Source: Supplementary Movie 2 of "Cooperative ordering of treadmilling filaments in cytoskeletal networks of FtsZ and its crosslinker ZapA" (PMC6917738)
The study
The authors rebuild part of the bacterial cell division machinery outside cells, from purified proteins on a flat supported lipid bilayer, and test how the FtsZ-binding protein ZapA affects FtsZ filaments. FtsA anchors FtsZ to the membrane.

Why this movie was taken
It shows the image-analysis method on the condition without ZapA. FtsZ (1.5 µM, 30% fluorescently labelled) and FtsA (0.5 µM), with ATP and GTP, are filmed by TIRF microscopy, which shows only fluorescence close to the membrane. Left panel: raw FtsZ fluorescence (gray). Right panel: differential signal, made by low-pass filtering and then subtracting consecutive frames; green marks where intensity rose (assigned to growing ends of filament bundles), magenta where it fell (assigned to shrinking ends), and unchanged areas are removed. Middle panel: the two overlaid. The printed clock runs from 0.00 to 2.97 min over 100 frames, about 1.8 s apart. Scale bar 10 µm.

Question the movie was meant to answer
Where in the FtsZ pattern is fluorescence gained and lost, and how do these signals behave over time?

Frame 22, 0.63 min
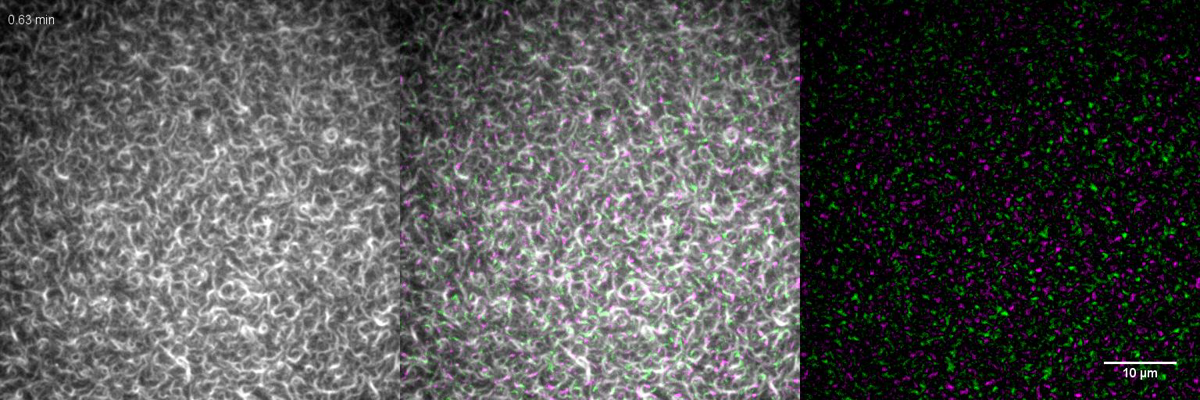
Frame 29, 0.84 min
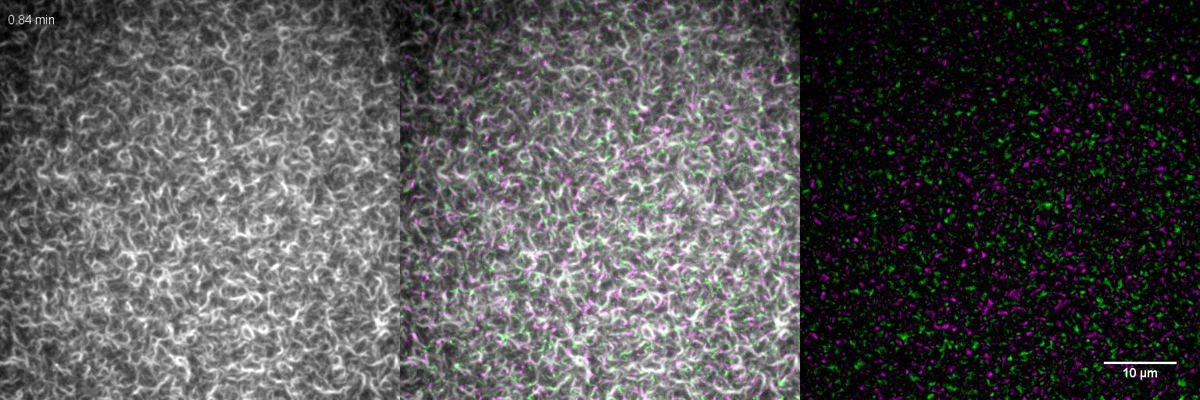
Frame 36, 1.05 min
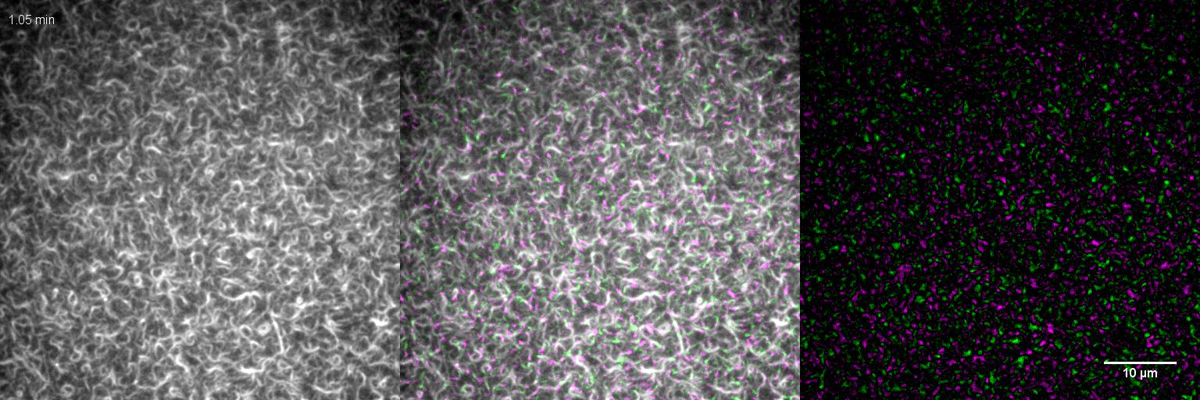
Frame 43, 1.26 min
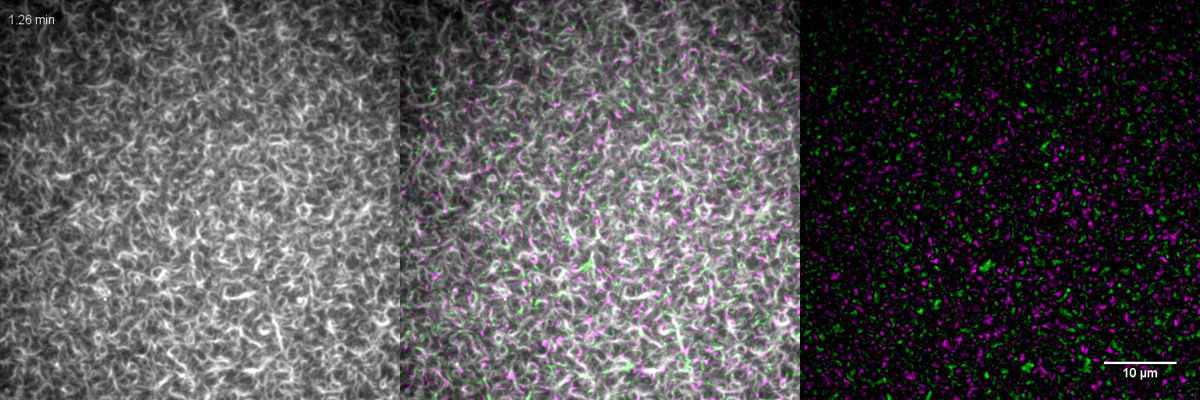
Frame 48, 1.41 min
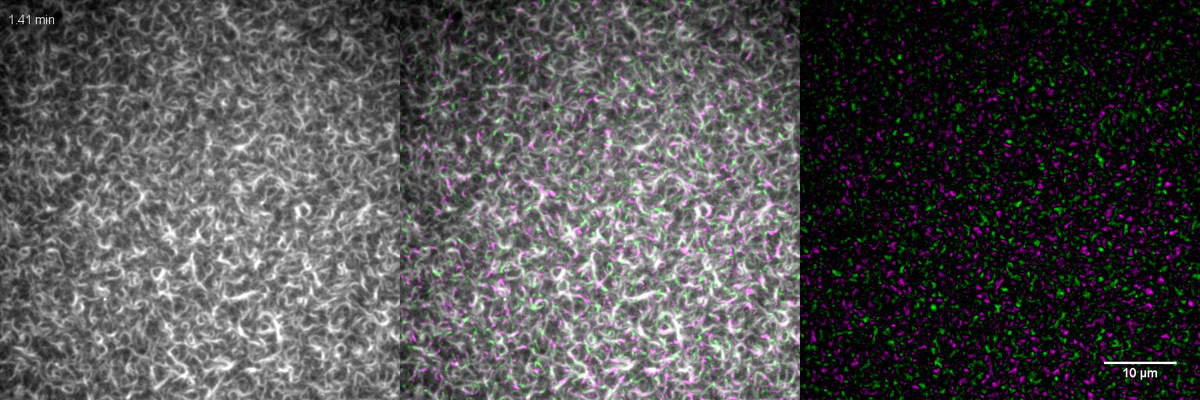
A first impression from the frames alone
An open FtsZ bundle with two free ends stays in place for about 40 s instead of travelling. The bundle is visible at nearly the same site from about 0.75 to 1.44 min while it changes from an S-shaped hook to a smoother, straighter strand. At the roughly 40–70 nm/s recorded for patches in my notes, a bundle of uniformly polar filaments treadmilling without hindrance should move about 1.6–2.8 µm in that time. Closed rings can hide such motion but an open bundle should not. Its filaments may therefore have mixed polarity, or short filaments may turn over along its whole length. If so, its visible ends are not simple growing and shrinking ends, and the differential signal may under-report its turnover.

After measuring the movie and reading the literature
An FtsZ bundle stays put while its contents change
One strand in a network of bacterial division filaments stays in place for about 40 to 50 seconds while gain and loss continue along it, but the movie cannot tell whether its filaments point one way or both ways.

The first reader saw an open FtsZ bundle keep its place for about 40 s and inferred mixed polarity or turnover along its whole length. What cannot be tested comes first: this movie has no single-molecule or bleaching data on this bundle, and every polarity test available proved too weak to decide.

The place-keeping is real for this one bundle. There is no drift, saturation or bleaching to explain it. The core stays within about two pixels from frame 24 to 53, doubles in contrast by frame 47 and is mostly gone by frame 57. The description needs correcting. In frames 22-32 the site holds the lower arc of a ring and a hooked strand, which merge into the bundle. Two free ends are clear only in about frames 38-48, and they move: the right end withdraws 0.8 µm and later re-extends; the left end moves in or out depending on threshold. For frames 30-43, at the higher threshold, both ends do shift left together. Persistent open ridges are not rare: 60 in four windows of this field, more with ZapA.

Staying put does not require mixed polarity. The argument treats a 5 µm bundle as one long filament, but the paper measures filaments of about 0.4 µm and FtsZ lifetimes of 6-7 s. A track of such filaments can keep its outline while its contents change, whichever way they point. The paper's kymographs show steady stripes crossed by one-way streaks, although its no-ZapA example is a ring, not an open bundle. The pattern's correlation half-time is about a minute. Differential signal on the core equals that on equally bright pixels, so specific under-reporting is not supported.

Is it mixed or polar? In the wavy bundle four tracks run one way and five the other. They tend to converge in frames 33-54, but not over 26-49, and 11% of random curves score as high. The neighbouring straight bundle, also stationary, looks one-way: 7 of 8 tracks, P = 0.063. That is one example chosen after the fact. Across 11 persistent ridges, track pairs agree no more than by chance (0.496 ± 0.074), and only 2 of 11 are nearly one-way. This goes against a claim that stationary bundles are generally polar. It does not prove mixing: random curves, and the ZapA bundles that the paper calls polar, give the same result.

Seen: a stationary, merging, dissolving bundle with gain and loss along it. Inferred from the paper: short-filament turnover. Untested: polarity. The ordinary reading is about 70% likely, and mixed polarity about 25%, which could coexist with it. Score low.

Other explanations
(1) Mixed polarity, including streams converging on the middle (about 25%; can coexist with the best explanation). For: tracks in the wavy bundle run both ways (4 against 5); two strands merged to make it; in frames 33-54 convergence is 0.5; 11 persistent ridges show no shared direction. Against: random curves reach 0.45 convergence in 11% of cases; over frames 26-49 convergence is 0.08-0.2; mean convergence over the 11 ridges is -0.03; random curves give the same coin-flip, so stray tracks from crossing strands in the 4-px corridor explain it as well. Control: at two rings, where one direction is expected, 8 of 11 tracks agree, so the tracker sees polarity only imperfectly. (2) Bundle travelling as one unit (about 3%): core fixed, end motion not sustained. (3) Different strands occupying one site in turn (about 25%, overlaps the best): seen for frames 22-32. (4) Inert aggregate (under 5%): it brightens, reshapes, carries normal gain and loss, dissolves. (5) Drift, bleaching, display (under 3%): a check.

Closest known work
Nearest: PMC6917738 (source, opened): same system; pattern persistence, 50 nm/s, about 0.4 µm filaments, polar bundles. Left as new: only the polarity of one open stationary bundle, which is not resolved here. PMC10709145 (opened, passages): same FtsZ/FtsA system; rings and bands made of many transiently interacting filaments; collisions scored parallel or antiparallel; nematic-like order with treadmilling but no large-scale flow at high density. Differs: collective phases and higher density, no single-bundle polarity. PMC11473364 (opened, passages): treadmilling filaments that meet obstacles stop growing, shrink and are replaced, giving nematic order; a possible mechanism. PMC5979038 (opened, passages): FtsZ-YFP-mts, filaments about 390 nm, dense bundles with arrested treadmilling and slower turnover. PMC6386697 (abstract only): bidirectional FtsZ treadmilling in S. pneumoniae cells; in vivo.

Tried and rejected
Measurements that went against my reading or failed: (a) kymograph correlation separated synthetic polar from mixed bundles (0.52 ± 0.12 against 0.03 ± 0.16) and found one ring, but missed two other rings; 60 persistent ridges did not differ from random curves (P = 0.21). It gave the wavy bundle a weak rightward index (0.22-0.26 for frames 26-49, 0.08-0.13 for 24-54). (b) The same correlation supports one-way flow in the straight bundle (-0.26 to -0.43), but my own stricter tracking kept only 3 tracks there, all one way, and only 3 ridges in the main movie. (c) Population track polarity with the paper's differential panel: coin-flip, 11 ridges, so my first idea that stationary bundles here are generally one-way is withdrawn. (d) +ZapA ridges (62) also equal random curves (P = 0.95), although the paper calls those bundles polar, so the test lacks power. (e) In the straight bundle gain exceeds loss (24.3 / 11.9) while it is growing. (f) Under-reported turnover: not supported, but comparison with equally bright pixels cannot exclude under-reporting everywhere.

